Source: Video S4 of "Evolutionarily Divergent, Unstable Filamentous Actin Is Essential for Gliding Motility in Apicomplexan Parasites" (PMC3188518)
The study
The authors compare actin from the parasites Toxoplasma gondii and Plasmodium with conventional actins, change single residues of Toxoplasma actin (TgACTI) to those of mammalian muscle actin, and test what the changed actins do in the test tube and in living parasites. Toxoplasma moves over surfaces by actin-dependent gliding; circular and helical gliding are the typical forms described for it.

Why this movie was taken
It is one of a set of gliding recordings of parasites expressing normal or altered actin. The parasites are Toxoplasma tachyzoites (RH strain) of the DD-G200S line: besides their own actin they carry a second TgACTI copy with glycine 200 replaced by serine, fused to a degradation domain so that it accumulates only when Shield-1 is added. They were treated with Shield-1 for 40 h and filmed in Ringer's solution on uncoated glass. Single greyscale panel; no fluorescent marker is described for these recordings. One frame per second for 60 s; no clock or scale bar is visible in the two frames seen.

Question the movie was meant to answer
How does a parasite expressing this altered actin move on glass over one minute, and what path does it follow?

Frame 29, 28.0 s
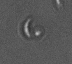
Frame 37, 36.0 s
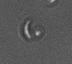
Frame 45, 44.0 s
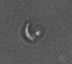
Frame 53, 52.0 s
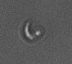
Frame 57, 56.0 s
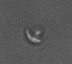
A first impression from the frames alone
The parasite switches between two preferred stations on its arc and slips back almost exactly to the earlier one. Seen: after the 48 s slip (held at 50 s), both tips and the bend lie very close to where they were at 36-37 s. By 52 s the cell is back near its 38-47 s position. The sequence is station A (about 30-37 s), station B (38-47 s), A (48-51 s), then near B again (52-53 s), with quick transitions. The notes describe slip and recovery but not this return to an earlier resting place. Inference: random loss of grip or drift should not choose the old position. A persistent adhesion patch, an elastic tether or membrane trail left at A, or a two-state balance between motor and tether would. Known from other work: Toxoplasma can glide back and forth, more often when actin turnover is slowed. A more stable serine-200 filament pool could therefore favour such bistability, but actin is not visible and native actin is present.

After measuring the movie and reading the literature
Stalled parasite jumps forward, then slips back
One Toxoplasma cell carrying a stabilised actin crept along a circle, jumped forward about a quarter of its length, held there about nine seconds, slipped back within a second to nearly where it had jumped from, and then moved forward again.

What cannot be tested comes first: adhesions and actin are invisible, each movie holds one chosen cell, and no wild-type cell stalls for as long. Cause is therefore inference throughout.

The reader noticed that this stalled Toxoplasma slips back along its arc to rest almost where it had rested before. The slip is real, once in this movie. Frame-by-frame registration shows slow creep, a jump forward at 37-39 s, a nine-second hold, a 3.4-px (about 1.7 µm, scale inferred) whole-cell slip between 47 and 48 s, a four-second hold, and a partial recovery at 52 s. The immobile body beside the cell stays within 0.1 px, so the stage did not move.

The 'two stations' came out against the reader. The cell climbs five or six levels, 'A' itself covers about 1.5 px, and the second 'B' falls 1.1 px short. The landing place lies between those at 34 and 37 s; against 36 s it is off by about 0.5 px, more than tracking jitter.

The narrower claim, jump forward and slip back near the departure place, holds for 2 of 3 fast slips in three G200S cells. In S3 the cell jumps 3 px, holds, and slips to within 0.2-0.6 px of its earlier rest, though a neighbour beside its tip may have helped. In S5 the slip runs about 1 px past the departure place. Wild-type S1 has no backward step beyond 0.6 px in 59 and the stalled double mutant S6 none in 30. At the G200S rate, about 3 in 100 slow steps, S1's 13 slow steps would predict 0.4, so these zeros neither show nor exclude an effect of the allele.

The favoured cause is stored strain at an adhesion that has not released (about 0.45). The S4 body is more bent when forward (9.4 px radius) and relaxes at the slip (10.5 px), yet it is most bent at 52-54 s, and S3 shows no clear bend change. The slip is no faster than ordinary gliding, so motor-driven reversal remains a serious rival, and chance is not excluded because the cell had already visited most of the arc.

The paper calls such cells stalled, incomplete or off-track and shows time-composites that hide direction; I found no backward motion described. Back-and-forth gliding under stabilised actin is known and modelled, and stick-slip is described in sporozoites. What remains new is small: unreported back-slips in three G200S cells, worth position-time tracking of many stalled cells, wild-type included.

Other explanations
1. Motor-driven reversal (patch/pendulum gliding), about 0.3. For: predicted for stable filaments; the slip, 3.4 px/s, is close to this cell's own forward steps (up to 3.7 px/s) and below the wild type's (up to 6.6 px/s), so passive recoil is not required. Against: net motion is strongly forward (+34.6 px), and in S4 the return stops near the old place and holds 4 s.
2. Random loss of grip, landing there by chance, about 0.2. For: the cell had crept over most positions from -6.6 to -2.9 px, so many slip sizes would land on visited ground; S5 misses its departure place; three events picked afterwards. Against: S4 and S3 land near the specific pre-jump place. No formal test is possible with three events.
3. Push by flow or a neighbour, about 0.05 for S4. A faint blob passes 30-35 px away at 44-47 s, moving 16-18 px/s in the direction of the slip, but the cell stays until 47 s and the compact body never moves. In S3 another parasite is beside the leading tip at 43-47 s and could have caused that slip; if so, the count of clean returns falls to 1 of 2. S3's earlier slow return (2.2 to -0.2 px, 29-35 s) has a neighbour no closer than about 25 px by eye.
4. Drift, splice or tracking artefact, under 0.02.
5. Leading tip meeting the compact body: may explain stopping near B in S4; no such body lies beside the cells in S3 or S5.
6. True two-state bistability: came out against (staircase of levels).

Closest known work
Nearest opened: PMC11631758: back-and-forth patch/pendulum gliding in Toxoplasma and Plasmodium, more frequent with jasplakinolide, with a model in which stable filaments recirculate. Same: reversal when actin is stabilised. Differs: drug or ADF loss, not the G200S allele; no hold and return to the departure place in the passages read. Its Supplementary Table 1, which could list this study, was not seen.
PMC8557484 (opened): says sporozoites move by stick-slip (citing Münter 2009) and patch-glide over one adhesion point. Same kind of motion; different parasite and cause.
PMC12583564 (opened): patch gliding in CSP repeat mutants; elastic repeats. Different parasite and molecule.
PMC3954763 (opened): stop-and-go invasion in myoA KO; no recoil found in the passages read.
PMC5242020 (opened): attachment depends on actomyosin; no recoil passage found.
PMC6055528 (opened): Plasmodium actin study with a pausing model; only a supplement legend was relevant.
Mehta and Sibley 2011 (PMC3078074): could not be opened. Pavlou 2020: seen only as a reference, not opened.
Left as new: unreported fast back-slips in 3 of 3 G200S circular movies, 2 of 3 returning near the departure place.

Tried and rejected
Two discrete stations: rejected by registration (staircase; second B 1.1 px short). Drift and splices: rejected by the fixed body and image differences. Centroid steps as the reversal measure: replaced by frame-to-frame registration because the thresholded areas are noisy. Apparent S5 reversals at 3-5 s (-1.0, -1.0 px): rejected, since the sign was carried across a gap in tracking and the motion is forward on that circle. S2 tracking failed (faint cell, several parasites). Bend change in S3: none clear. Wild-type S1 as proof of absence: withdrawn, too few slow steps. Smaller backward steps exist and do not fit jump-and-return: S4 at 36-37 s, -0.77 px, with no jump before it.

